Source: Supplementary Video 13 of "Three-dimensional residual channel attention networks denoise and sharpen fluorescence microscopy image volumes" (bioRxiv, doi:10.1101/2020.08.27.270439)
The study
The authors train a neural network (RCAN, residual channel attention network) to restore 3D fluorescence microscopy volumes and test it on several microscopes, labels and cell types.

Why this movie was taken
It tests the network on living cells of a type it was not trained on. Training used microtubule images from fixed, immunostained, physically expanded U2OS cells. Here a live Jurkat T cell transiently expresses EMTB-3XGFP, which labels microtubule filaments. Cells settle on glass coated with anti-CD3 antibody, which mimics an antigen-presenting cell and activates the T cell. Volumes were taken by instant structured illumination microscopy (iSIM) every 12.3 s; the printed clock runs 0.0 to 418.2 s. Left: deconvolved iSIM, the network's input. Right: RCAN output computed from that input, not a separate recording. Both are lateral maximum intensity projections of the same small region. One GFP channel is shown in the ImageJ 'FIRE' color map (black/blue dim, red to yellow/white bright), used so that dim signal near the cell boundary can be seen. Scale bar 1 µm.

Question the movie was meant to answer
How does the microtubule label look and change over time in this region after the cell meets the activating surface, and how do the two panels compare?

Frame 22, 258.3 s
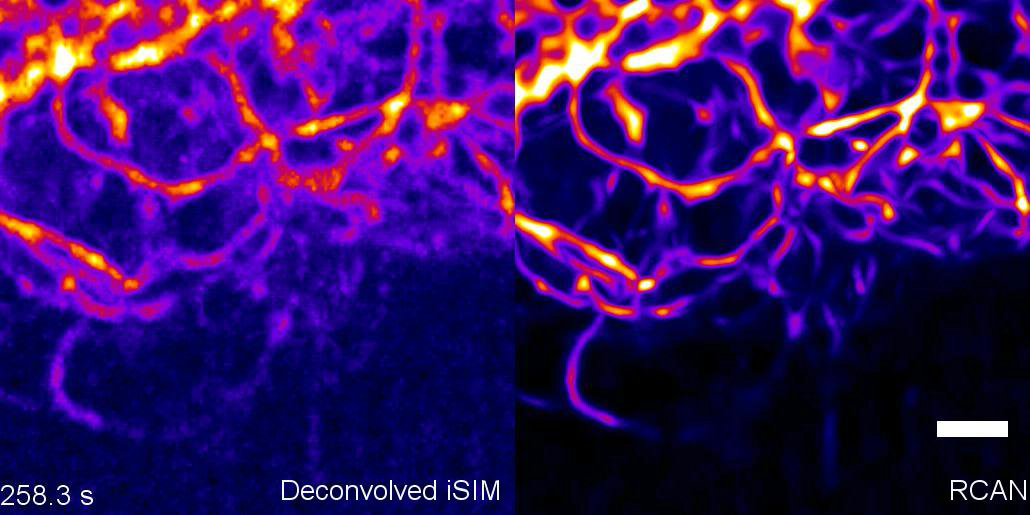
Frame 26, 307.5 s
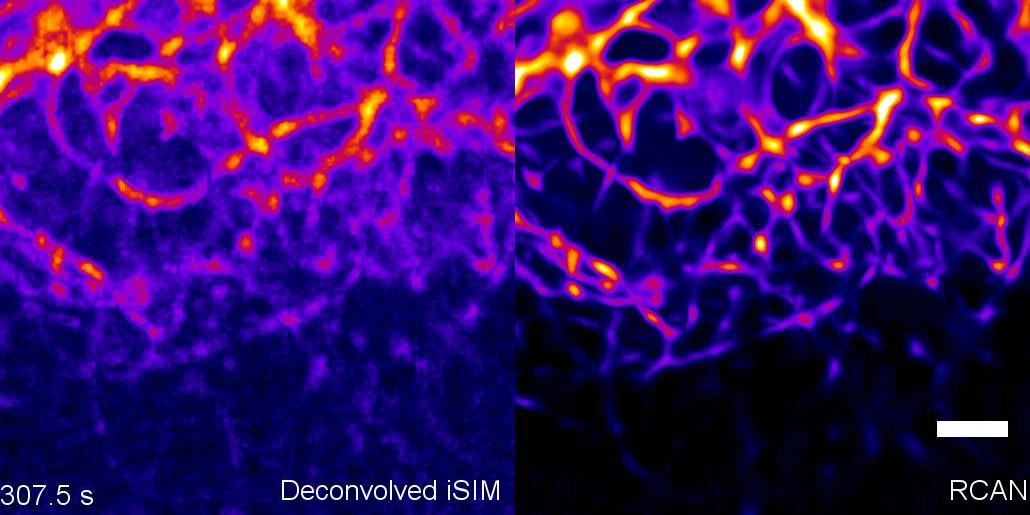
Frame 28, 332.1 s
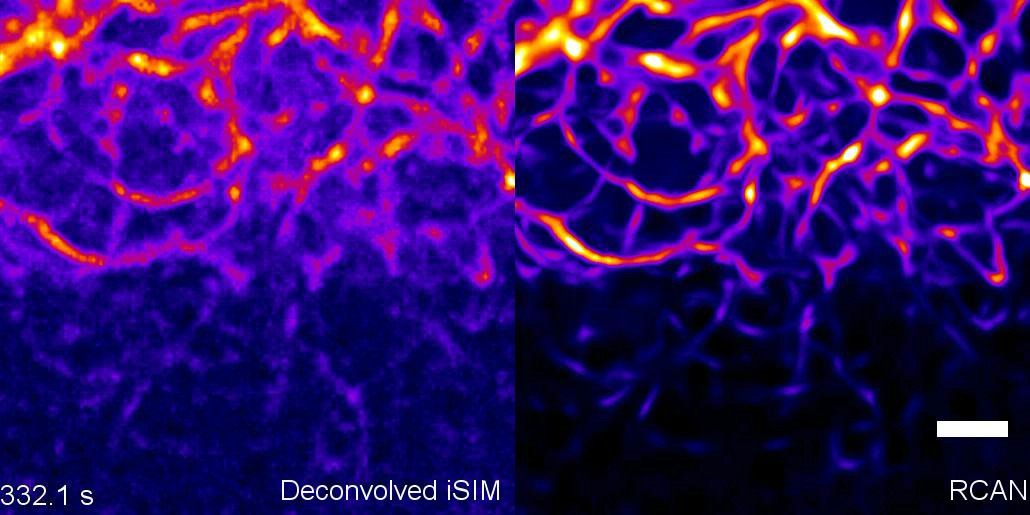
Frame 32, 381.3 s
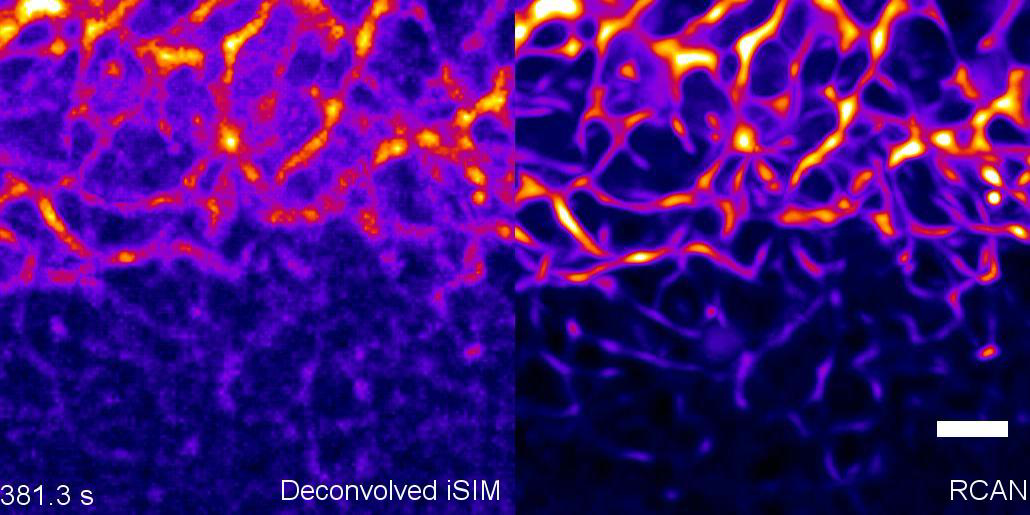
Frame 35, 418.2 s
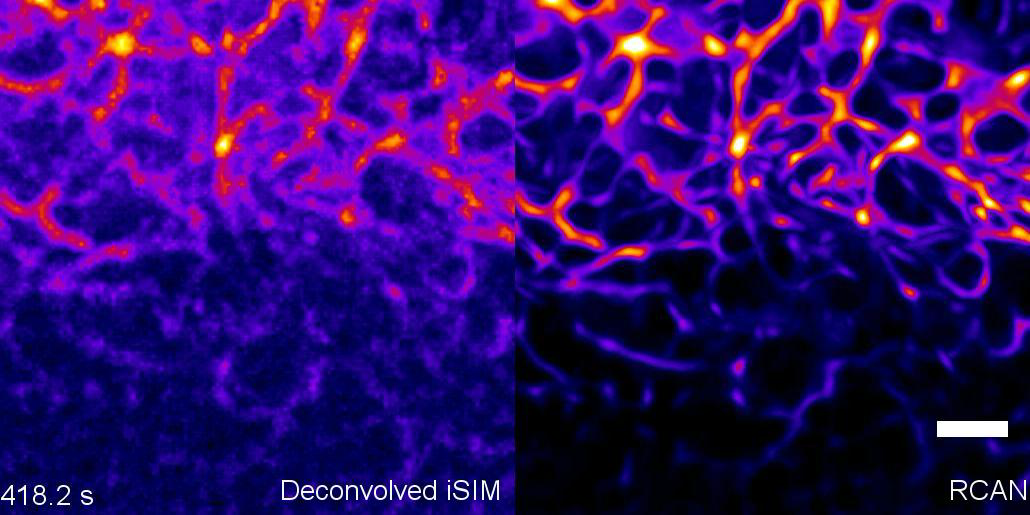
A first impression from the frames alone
RCAN output shifts from long filaments to a honeycomb of short linked segments as input quality falls. Seen: early output is dominated by long tracks also plain in the input. Late output contains many small polygons and three-way junctions, where the input is mottled and grainy. Known: microtubules do not ordinarily form a closed branched mesh at this scale. Inference: part of the apparent finer mesh may be the network joining noise ridges and crossings, so biological fragmentation could be overstated. Real splaying of bundles may contribute.

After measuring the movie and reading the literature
The late microtubule "honeycomb" is mostly not new
In one restored movie of a spreading T cell, small closed loops are about as common at the end as at the start, with a dip in between; long segments shorten somewhat in both the network's input and its output, and noise could account for some, but probably not most, of the late mesh.

The decisive test, running the authors' network on degraded early volumes or comparing with a high-signal image, cannot be done from the published movie. What follows concerns one region of one cell.

The first reader saw restored microtubules turn from long filaments into a honeycomb as the input grew grainy. Against the start of the movie this does not hold. Loops number 18.3 per frame in frames 1-7 and 19.0 in frames 29-35, with equal median area, and junctions are 1.55 per um in both. The early polygons are easily overlooked beside bright bundles. Against the middle it does hold: in a smaller window rings rise from 9.9 per frame in frames 8-14 to 17.0 at the end. Long segments shorten modestly, 0.50 to 0.45 um or 0.74 to 0.58 um by threshold, and the input shortens at least as much.

Is the late mesh noise? Some evidence says mostly not. All 133 late loops have a brighter rim in the input, although loops chosen in the output must reflect their input, noise included. Better evidence is recurrence in separately acquired volumes: 39% late, 20% early, 2.7% by chance. Simulated noise never produced such a rise. Fixed pattern is small in the dense zone.

Other evidence leaves room for noise. A small regressor, standing in for the network, makes more loops and junctions when early frames are dimmed and made noisy, by amounts like those seen late. Two noise draws on an unmoving frame still share more than half their loops, so slower motion with appreciable noise could give 39%. Dim junctions recur less than bright ones, and at the cell edge barely above chance. Pure noise scores high on loop counts, though at one seventh of the contrast. The regressor itself is hardly better correlated with late output than the raw input (0.959 against 0.954).

The best reading is therefore real filaments overlapping in projection, with a noise-made minority. Sixteen synthetic filaments make loops merely by crossing, so no branched mesh is needed; that crossings are the cause here is inference, since depth is lost.

Neither Video 12 (same cell) nor Video 14 (another cell, but not dim) shows a clear shift. Fig. 4e prints the late mesh without comment on topology, and the paper itself warns of failure at low signal. The result is ordinary: do not read fragmentation, or single dim links, from late restored frames.

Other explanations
A. Noise ridges joined by the network make MOST of the late mesh, about 12%. For: regressor on dimmed early frames, 1x noise: junctions/um 1.25 to 1.65, segment 0.62 to 0.44 um; rings 13.9 to 17.6 (frames 1-7), 9.9 to 12.4 (8-14), 10.9 to 14.0 (15-21), and 17-20 at 1.5x, the range of the late count. Only 54-60% of its rings match undegraded RCAN at 1x. Against: recurrence rises late; pure-noise output contrast is 20 vs 141 in late RCAN. Noise was set from the late fringe, which includes real dim filaments, so 1x is probably an upper bound.
B. Noise contributes a MINORITY, compatible with the best explanation, about 60%: supported by the same simulation, not separable from biology.
C. Real splaying or fragmentation as a contributor, about 30%: input segments shorten, but dimming may do that.
D. Fixed camera/iSIM pattern: weak outside the cell (sd 0.73 vs late 2.9); removing it cuts outer lag-1 correlation 0.30 to 0.19. Unlikely in the dense zone.
E. True branched mesh, about 3%: unnecessary, and not tested without z.

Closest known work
Nearest: source preprint 10.1101/2020.08.27.270439 (opened): same method, already reports failure at low input SNR, on other labels and spheres; it does not discuss this mesh. PMC7817182 (opened, passages): STED and expansion microscopy of Jurkat microtubules on anti-CD3, fixed at 2-7 min; single microtubules in 3D and dense synaptic arrays; same cell type and surface, but fixed and without restoration. PMC13366542 (opened, passages): low-SNR restoration comparison; warns that artefacts compromise analysis; no T cells in the passages read. PMC9581941 (abstract only): quality measures for network-reconstructed microtubules. Left as new: only the measurements on this one movie.

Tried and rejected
Flat reading of ring number: rejected, since rings dip in frames 8-21 and rise again. Ring or junction counts as a noise detector: rejected, pure noise scores high. Fixed and adaptive windows agree. Topology against input signal: only closed cells relate significantly over all frames (rho 0.44, p=0.008); nothing at p<0.05 in frames 1-28, junctions/um2 p=0.056. Checks stopped with script errors; main parts rerun in a check. The strict-threshold run of a check was completed only for the dense window.

